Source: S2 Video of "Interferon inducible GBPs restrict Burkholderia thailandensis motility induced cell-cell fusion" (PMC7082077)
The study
The authors infect mouse bone marrow-derived macrophages with the intracellular bacterium Burkholderia thailandensis, which can make host cells fuse into multinucleated giant cells, and test what interferon signalling and guanylate-binding proteins (GBPs) do in this infection.

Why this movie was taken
It shows GbpChr3-KO macrophages, which lack GBP1 (GBP2b), GBP2, GBP3, GBP5 and GBP7; a companion movie shows wildtype cells. The cells were unprimed (no interferon pre-treatment) and infected at MOI 5. Before seeding, they were stained with one of two cytosolic dyes, CellTrace Far Red (presumably red) or CellTrace Violet (presumably blue), and mixed 1:1, so mixing of the two dyes within a cell can report fusion. Sytox Green (green) stains nuclei of permeabilised cells. The grey background is transmitted light (DIC). Single panel, confocal. The caption gives one image every 45 min, but the file has 65 frames and no printed clock, so total time and start time are unsure. No scale bar.

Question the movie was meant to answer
Do infected macrophages lacking these GBPs mix their cytoplasm with neighbours or become permeable, and if so when?

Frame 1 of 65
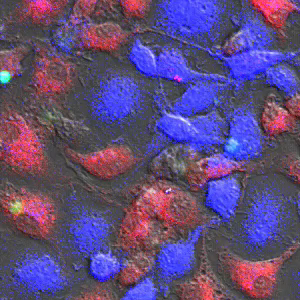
These are mouse bone marrow-derived macrophages, phagocytes that normally engulf bacteria and digest them in phagosomes. In other work, Burkholderia thailandensis escapes into the cytosol, moves on host actin to the cell surface, and uses a type VI secretion system to fuse its host with a neighbour, spreading without leaving the cytoplasm. GBPs are interferon-induced GTPases that attack cytosolic pathogens. These cells lack five of them, so the experiment probes what happens without that defence, including any induced by interferon the infected cells make themselves.

At this point the population is still mostly individual cells. Macrophages are spread or spindle-shaped, many with long processes, and most hold only CellTrace Far Red or only CellTrace Violet, with the dyes meeting at sharp borders even where cells touch. A few carry or overlie both, notably one beside the central Violet cluster; overlap, engulfed material or early fusion could explain these. A broad Far Red mass below it may contain several nuclei, but same-dye fusion would be invisible to this assay. Sytox marks only a few compact spots, some over dye-retaining cells, so these may be engulfed or overlying dead-cell remnants. The bacteria are unlabelled, so infection itself cannot be seen.

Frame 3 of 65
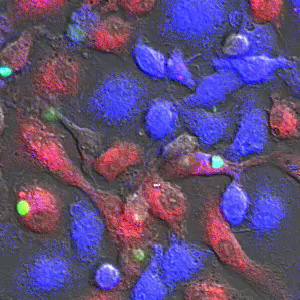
Macrophages are crawling and clearing debris, with no convincing fusion yet, over what the caption's interval makes about 90 min. Far Red cells have remodelled strongly: one at the left edge has stretched from a broad shape into a spindle reaching the central cluster. That cluster, suspected earlier of being multinucleate, has resolved into separate rounded and then spread cells, which argues for crowding rather than same-dye fusion there.

The dual-dye cell beside the Violet cluster still holds Violet in a discrete patch within Far Red cytoplasm. Free cytosolic dye would probably even out within minutes, so the patch fits engulfed or overlying material better than fusion. A compact Sytox-positive body has moved from the Violet neighbour's edge onto or into this cell, probably a dead-cell remnant being captured. The Violet cell below now touches it through a thin process, without obvious dye exchange.

Some Sytox bodies are brighter, possibly from focus, but no spread, dye-filled macrophage has clearly gained a Sytox-stained nucleus of its own.

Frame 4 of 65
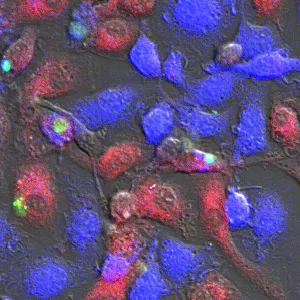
Clearance of dead cells still dominates, and there is no clear fusion, though one cell now deserves watching. Beside the process of the faintly dyed spindle macrophage, a small rounded cell has a nucleus-sized Sytox signal ringed by both dyes. A dim Sytox body lay close by before, so this may be that corpse shifted into focus, or a newly permeabilised cell. CellTrace binds proteins covalently, so a leaky cell can keep much of it; the second dye could come from the thin Far Red macrophage around it.

At the left, the compact Sytox body on a Far Red macrophage has broken into smaller pieces, probably a dead nucleus being fragmented or digested. Lower down, a rounded Violet cell is gone from its place and a sharply bounded Violet patch sits within Far Red cytoplasm nearby. That suggests engulfment or overlap, as does the central cell's persistent Violet patch, since fused cytoplasm should blend.

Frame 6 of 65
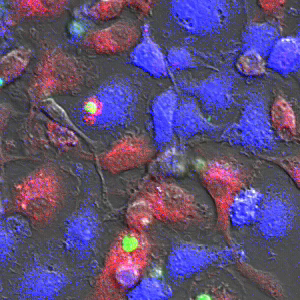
Efferocytosis, the engulfing of dead cells, still dominates, and it explains the cell flagged earlier. Its Sytox-positive body has moved onto or into the neighbouring Violet macrophage, carrying a compact Far Red shell, while a mottled, Sytox-negative cell remains behind. So the body was probably a corpse, not that cell's own nucleus. The Far Red stays bounded, as expected of phagosome contents and not of fusion.

One macrophage has, however, probably become permeable. The spread Far Red cell at the lower margin loses most of its dye within one interval, leaves granular remains, and a nucleus-sized Sytox signal appears beside them. Early lytic death fits this better than an arriving corpse, and it happened with no sign of fusion.

The Sytox fragments on the left Far Red macrophage shrink and vanish, consistent with lysosomal DNA digestion, though focus may contribute. In the lower Far Red macrophage, a dim Sytox body becomes bright and nucleus-sized beside the still-bounded Violet inclusion, probably another captured corpse. The central dual-dye cell overlaps or has joined the adjoining Far Red cell, its Violet less sharply bounded; digestion or early fusion is possible. Next to it, a rounded Violet cell has become lumpy without Sytox, perhaps blebbing before death.

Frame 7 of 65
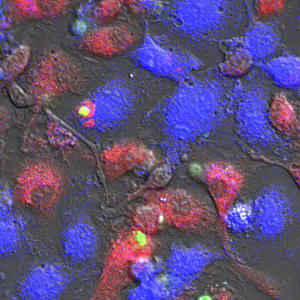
Same-dye fusion now becomes a real possibility. Three neighbouring Violet macrophages, separated by gaps or borders one interval ago, form one broad Violet sheet with no clear boundary and what may be two nuclei. The two Violet cells just above also look continuous. B. thailandensis could have fused their membranes, but because the dyes match, close packing or overlap would look similar; an earlier cluster here separated again. If fused, this sheet should stay together.

No Far Red macrophage has clearly blended its cytoplasm with a Violet one. The Far Red shell around the captured corpse remains compact at the Violet macrophage's edge. In the lower Far Red macrophage, the Sytox body has shrunk and become irregular, which fits corpse breakdown. Its Violet inclusion now lies at the cell's margin, so my engulfment reading is less secure; it may have been only attached.

The lumpy Violet cell has rounded smaller and turned granular but stays Sytox-negative, probably dying without having lost membrane integrity.

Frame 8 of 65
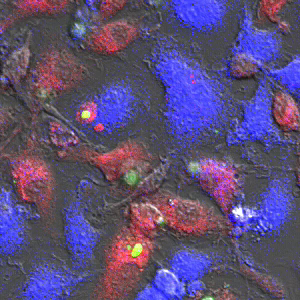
The case for same-dye fusion strengthens. The upper Violet macrophage, joined to the broad Violet sheet by a narrow waist one interval ago, now forms one smooth mass with it, with no visible border. Far Red specks from the upper cell persist inside as discrete points, probably engulfed material. Nuclei cannot be resolved, so one cell sliding over another remains possible.

The Far Red macrophage above the dying Violet cell now shows more diffuse Violet, making it a candidate for dye mixing, but no partner has gained matching Far Red. The dying cell itself has broken into granular lumps without Sytox, resembling apoptotic fragmentation.

Against the lower edge of the central Far Red macrophage, a faint nucleus-sized Sytox body appears about where a rounded, dye-poor body with a little Violet lay one interval ago. A captured or overlying corpse becoming permeable is likelier than lysis of this dye-retaining host, though that is unsettled.

The lower Violet "inclusion" has left the Far Red cell's margin, so it was probably attached, not engulfed.

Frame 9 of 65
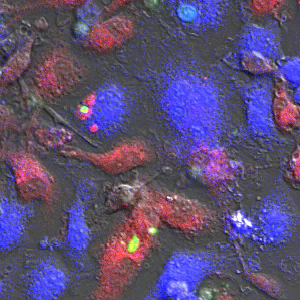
A second macrophage has probably become permeable without visible fusion, and it is the clearest case so far. In the spread Violet macrophage at the top edge, a smooth, oval, full-sized nucleus has taken up Sytox where none was stained one interval ago, while about a third of the surrounding Violet signal is lost. The smooth shape fits the cell's own nucleus better than a shrunken corpse, so its membrane has probably become leaky, perhaps by lytic death. Covalently bound dye would explain the remaining Violet.

The broad Violet sheet has shifted down to meet the dual-dye candidate, which has contracted away from the apoptotic fragments and looks more evenly mixed. Far Red does not enter the sheet, so contact or overlap is more likely than completed fusion.

The central Far Red macrophage has become a spindle without its Sytox body, leaving a granular, dye-poor body beneath it. Host lysis now looks unlikely, and the material was probably overlying or loosely attached rather than engulfed.

Among the lower Far Red cells, borders are blurred, making same-dye fusion possible but unproven.

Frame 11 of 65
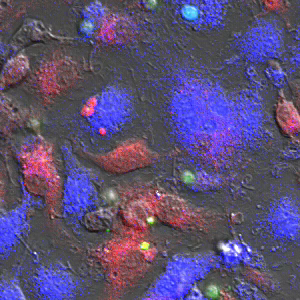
The central Violet sheet now looks like a growing giant cell, with the first good candidate for cytoplasmic mixing between dyes. The dual-dye macrophage first broadened against the sheet, then its border disappeared, and Far Red now grades into the sheet's lower half. The Violet cell alongside extended processes toward the sheet and then became continuous with it. This makes fusion more likely than my last reading of contact or overlap. Still, soluble labelled protein should even out within minutes, so the lasting gradient suggests recent joining, a narrow bridge, poorly mobile dye or some remaining overlap. The round Sytox body at the lower margin brightened but sits outside the main mass, so it does not show that the sheet is leaky.

The upper Violet macrophage keeps its full-sized Sytox-stained nucleus, now rounder, supporting true permeabilisation. Elsewhere, the corpse in its Far Red shell loses nearly all Sytox, and the lower Far Red cell's body shrinks, consistent with DNA digestion.

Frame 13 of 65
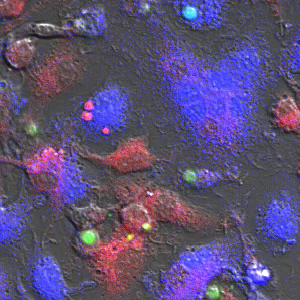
The central giant cell is probably still growing by recruiting neighbours. A macrophage carrying mainly Far Red left the upper Violet cell with its Sytox body, stretched to the sheet's upper edge within one interval, and now forms a lobe with no visible border. The large Violet macrophage above the sheet then merged into a second lobe. Faint Far Red now reaches the middle of the sheet, strengthening the fusion reading, but its concentration around two probable nuclei suggests incomplete mixing or remaining overlap. No Sytox-stained nucleus appears inside, so fusion, if real, has not made the cell detectably leaky.

Two more mixing candidates appear: the lower Violet macrophage gains diffuse Far Red beside a probable nucleus, and the left Far Red macrophage meets the neighbouring Violet one in a mixed zone. Its Violet half remains distinct, so overlap is still plausible there.

Beside the lower Far Red macrophage, a bright, round Sytox body newly appears, either another permeabilised cell or a corpse that moved in.

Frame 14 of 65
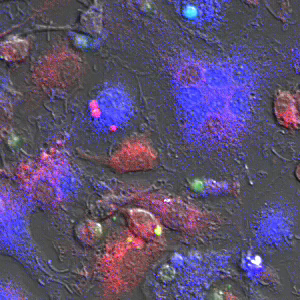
The central sheet now looks much more like a true multinucleated giant cell. It has pulled its two lobes into one compact body, where several round, probably nuclear outlines share a continuous Violet cytoplasm. Two of them carry Far Red and exclude Violet, so the uneven dye I read as incomplete mixing may partly be nuclei from Far Red cells, which could keep covalently labelled nuclear protein after the cytoplasm blends. None takes up Sytox.

At the left, the Far Red and Violet macrophages lose their clear division as both dyes spread through most of the pair, supporting recent fusion. The enlarged Violet cell below now abuts them and may be joining.

The lower Violet macrophage that had gained diffuse Far Red has probably lysed. Within one interval its Violet halves, its Far Red vanishes, its cytoplasm turns granular and a round, nucleus-sized body with a faint Sytox rim stands out. Losing both dyes together fits a leaking mixed cell better than an overlapping Far Red neighbour moving away.

The bright Sytox body by the lower Far Red cell leaves only a faint remnant in a rounded body, consistent with corpse digestion or a focus shift. At upper left, the compact Violet body with Sytox reappears after one interval against a thin macrophage, so it is probably the earlier corpse, not a new permeabilisation.

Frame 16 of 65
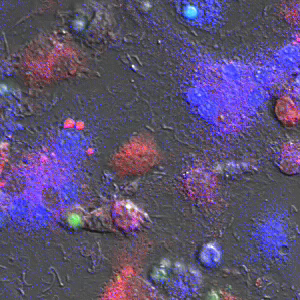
A second giant cell is now assembling at the left, the clearest two-dye fusion so far. The mixed pair and the Violet macrophage below first became one mass, with both dyes reaching into the formerly Violet cell. The Violet macrophage carrying Far Red corpse pieces then moved down and abutted its top without a visible border. That newest lobe is still mostly Violet, so it may have just fused or merely overlap. Its corpse pieces stay compact, as phagosome contents should.

Inside the mass, some probable nuclei hold Far Red and exclude Violet while others are Violet, supporting retention of each nucleus's original label. None takes up Sytox.

The central giant cell blends Far Red more evenly, loses its distinct Far Red nuclei, perhaps through focus, and appears to meet a Violet macrophage at its right.

Undyed rods and longer filaments have become plain on the bare substrate as the macrophages draw in. They are probably B. thailandensis outside cells, though some long threads may be retraction fibres. They are visible before either giant cell leaks, so giant-cell lysis is not needed to explain them.

Beside the left mass, the rounded body's Sytox returns brightly, so its earlier dimming was probably focus, not digestion. The lysed lower macrophage keeps losing Violet and shrinks to a lumpy remnant.

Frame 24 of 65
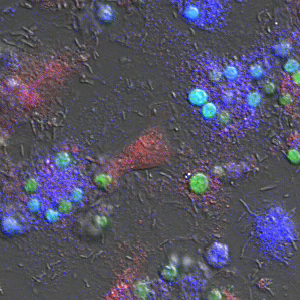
Both giant cells have lysed, each as a single unit. In the central one, a ring of about seven nuclei takes up Sytox within two intervals; six nuclei of the left one follow together one interval after the first. One shared plasma membrane failing would stain so many nuclei together. Unconnected neighbours also lyse in these same intervals, so timing alone is not proof, but with the borderless mixed cytoplasm it makes fusion much likelier than overlap. Left-mass nuclei with similar Sytox differ strongly in Violet, supporting mixed parentage with nuclear label retained. The cytoplasmic dye thins as the membranes fail, probably as unbound or soluble protein leaks out. Afterwards the nuclei hold their positions, as expected of dead cells.

The lysis wave is broader than the giant cells. The isolated dual-dye macrophage below the central one permeabilises with it, showing one large nucleus, and the lower Far Red macrophage drains its dye just before its nucleus stains. At the right edge, a mixed-dye cell lyses later, exposing two nuclei. Pyroptosis is plausible, but Sytox cannot identify the pathway. Lysis therefore does not need these five GBPs; whether they change its timing needs the wildtype movie.

The central Far Red macrophage survives and stretches to a Sytox-positive corpse, perhaps to engulf it.

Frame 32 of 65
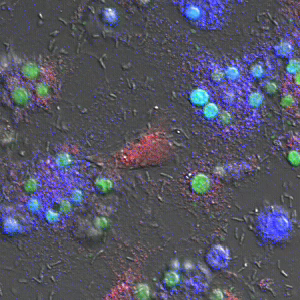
A third multinucleated cell has lysed, at the upper left. The mass, mostly Far Red with some Violet, first drew in. Three nuclei then took up Sytox within the same interval as its Far Red thinned, and they kept brightening for about four more. This again fits one shared membrane failing, with staining that continues as more Sytox enters and binds DNA. The two older giant-cell corpses keep their nuclei in place.

The isolated Violet macrophage at the lower right is reaching the same end without visible fusion. It pulls in its spread edge and rounds up; a nucleus-like outline then appears as Violet dims over it, with only a first trace of Sytox.

Free rods, probably B. thailandensis, crowd both cells as they contract. Some lie along thin threads from the Violet macrophage that carry its dye. These could be retraction fibres with bacteria attached or protrusions pushed out by bacteria; the images do not decide. Rods outside cannot show which cells are infected.

The central Far Red macrophage retracts from the corpse and leaves it behind, so my engulfment guess failed; it still excludes Sytox.

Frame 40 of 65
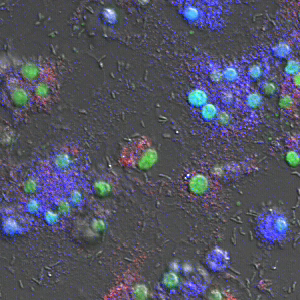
The central Far Red macrophage, the last well-spread cell here, has now lysed alone. It first pulled in its edges and rounded up with its dye concentrated. Within the next interval the Far Red thinned and an oval nucleus stood out with little Sytox, and by the one after that this nucleus was bright. The membrane had probably failed just before that middle image, so soluble labelled protein had drained while Sytox was still accumulating on the DNA. The cell has one visible nucleus and never gained clear Violet, so it gives no sign of having fused; its late death fits infection, or the toxic surroundings of lysed cells and free bacteria.

The isolated Violet macrophage at the lower right has followed the course I expected, but only partly. Its nuclear Sytox rises over the first few images and then levels at about half the central cell's signal, while its cytoplasm keeps nearly all its Violet. Its membrane may have opened less than in other lysed cells, or its labelled protein may be bound.

The older giant-cell corpses keep their nuclei fixed, while some free rods still shift around them without obvious increase.

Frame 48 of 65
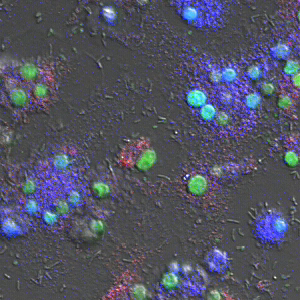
The macrophages have stopped changing: over about six hours by the caption's interval, no further cell visibly fuses, moves or newly lyses. The giant-cell corpses and the lone lysed macrophages keep their nuclei in fixed arrangements, with nearly steady Sytox. Their remaining CellTrace also persists, so the fast leak at lysis has ended; what stays is probably labelled protein trapped in or bound to the cell remains.

The isolated Violet macrophage at the lower right holds its weak nuclear Sytox level. Slow entry should have kept building the signal, so poorly stainable DNA is likelier to limit it now. The lumpy Violet body just below and to its left retains its dye without clear Sytox, but its stillness gives no sign of a surviving, active macrophage.

Among the free rods, some swim or drift while others stay put, and their numbers do not clearly rise. What rises is their staining: small Sytox-positive bodies between the corpses increase from about 20 to 28. Some are rod-like, so bacteria are probably becoming permeable, although cell fragments may contribute.

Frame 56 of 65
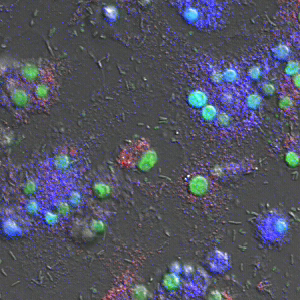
The macrophages remain inert for roughly another six hours by the caption's interval: no cell newly fuses, crawls or lyses, and the giant-cell nuclei keep their spacing, Sytox and residual CellTrace. Earlier, Sytox bodies touching living macrophages shrank or vanished within a few intervals. These nuclei persist, probably because no active phagocyte is left here to engulf the remains and digest their DNA. The weakly stained Violet macrophage at the lower right and the lumpy Violet body beside it are also unchanged, so the latter's membrane state remains unresolved.

Among the free rods, several stay in place, such as the crossed pair between the upper-left giant cell and the central one, while others come and go; many are probably stuck to the substrate or debris. Their numbers show no clear rise, whereas freely growing bacteria should multiply several-fold in this time. Small Sytox-positive bodies meanwhile increase from about 28 to 39, so a growing share of the bacteria is probably permeable. Net growth outside cells is probably restricted, by exhausted nutrients or perhaps an antibiotic in the medium.

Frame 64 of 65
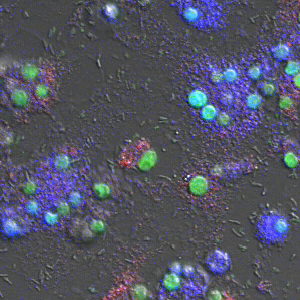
The macrophage response is over: for about another six hours by the caption's interval, no cell fuses, crawls or newly lyses. The giant-cell corpses keep their nuclei in place, with nearly steady Sytox and residual CellTrace, so their DNA and bound protein persist without a live phagocyte to clear them. The Sytox-stained nucleus at the right edge shifts only slightly, probably by passive settling or drift. The lumpy Violet body at the lower right still shows no clear Sytox.

Attachment of the free rods is not permanent: one arm of the crossed pair is gone while the other stays. The rods still show no clear net increase, and slightly more small bodies carry Sytox, which supports restricted growth and continuing loss of bacterial membrane integrity.

Within this field, then, a few unprimed macrophages lacking these GBPs lysed singly early on, many others mixed cytoplasm, and the resulting giant cells lysed as units, with the last unfused cells dying afterwards. Only the wildtype movie can show whether GBPs change the extent or timing.

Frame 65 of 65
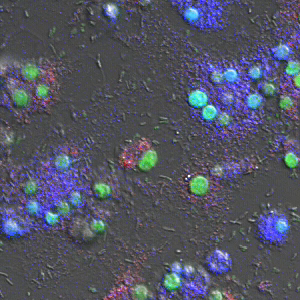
The macrophages do not visibly respond over this last interval: none fuses, crawls or newly takes up Sytox. In the left giant-cell corpse, the nuclei keep their arrangement and their unequal Violet labels within the residual mixed dye, so what persists is a dead shared cytoplasm whose nuclei probably still carry the label of their parent cells. The lumpy Violet body at the lower right ends without clear Sytox, so whether its membrane ever failed stays unresolved.

A few free rods near the isolated Violet macrophage change place while most others stay, with no clear increase, consistent with a mix of loose and attached bacteria that are hardly multiplying.

The movie therefore answers its question for these cells: without the five GBPs, some macrophages become permeable singly and early, many mix cytoplasm and then lyse as giant cells, and the visible lysis finishes well before the end.

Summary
Macrophages lacking five GBPs crawl, handle corpses, fuse and then die. Times count from frame 1 at the caption's 45 min interval; time since infection is unknown. Single cells start to lyse early: a Far Red macrophage at 3 h and a Violet one at 6 h. From about 4.5 h, neighbouring Violet macrophages merge into a sheet. It probably recruits a dual-dye and a Far Red neighbour by 7.5 to 9 h, becoming a compact multinucleated cell by 9.75 h, when a dual-dye macrophage nearby probably lyses. A second giant cell assembles at the left by 11.25 h. In other work, *B. thailandensis* drives such fusion with a type VI secretion system [PMC5626464]. Rods, probably these bacteria, are plain outside cells by then. The central giant cell lyses at 12 h and the left one at 12.75 h, within a wave that also takes unconnected neighbours. A third mass lyses at 19.5 h, a lone Violet macrophage at about 24 h and a Far Red one at 26 to 27 h. Corpses then persist to 48 h among rods that hardly multiply and increasingly take up Sytox.

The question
Yes to both, for this field. Cytoplasmic mixing becomes a good candidate in frame 11 (7.5 h) and convincing in frames 14 to 16. It is strongly supported in frames 17 and 18, when many nuclei in each mass take up Sytox nearly together; neighbours lyse then too, so timing alone is not proof. Permeabilisation begins in frame 5, reaches the giant cells in frames 17, 18 and 27, and ends in frame 37. The companion wildtype field looks different. Its macrophages lyse earlier and one nucleus at a time (about 14 Sytox bodies by frame 16, against 2 here), with no mixed multinucleated mass, no obvious free rods, and several spread cells left at the end. This fits reports that mouse cells lacking these GBPs become multinucleated more often, attributed to lost restraint of bacterial actin-based motility [PMC8406320]. One field each cannot measure the effect. Same-dye fusion is invisible to the dyes, and unlabelled bacteria cannot show which cells are infected.

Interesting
First, nuclei within one giant cell carry unequal Violet (frames 24 to 65), even when their Sytox is similar. They may keep covalently labelled protein from their parent cells, recording who fused; fairly sure of the difference, moderately sure of the cause. Testing: mix macrophages with differently coloured histones and compare each nucleus's dye with its histone colour.

Second, the central Far Red macrophage stayed Sytox-negative for about 13 h after the left giant cell lysed beside it. It may have been infected late, or killed by surrounding bacteria or debris; this is a guess. Testing: image fluorescent bacteria, add an antibiotic that cannot enter cells after the first lysis, and compare cells lacking caspase-1/11 or gasdermin D.

Third, free rods show no clear increase from frame 40 to 65, about 19 h, while small Sytox-positive bodies roughly double, from about 20 to 44; in the wildtype field they stay near 5. Bacteria outside cells may be starved or exposed to an antibiotic, and slowly losing membrane integrity. Low net growth is fairly sure for this focal plane; the cause is unsure, and some stained bodies may be cell fragments. Testing: count colonies from the medium and refresh it with and without antibiotic.

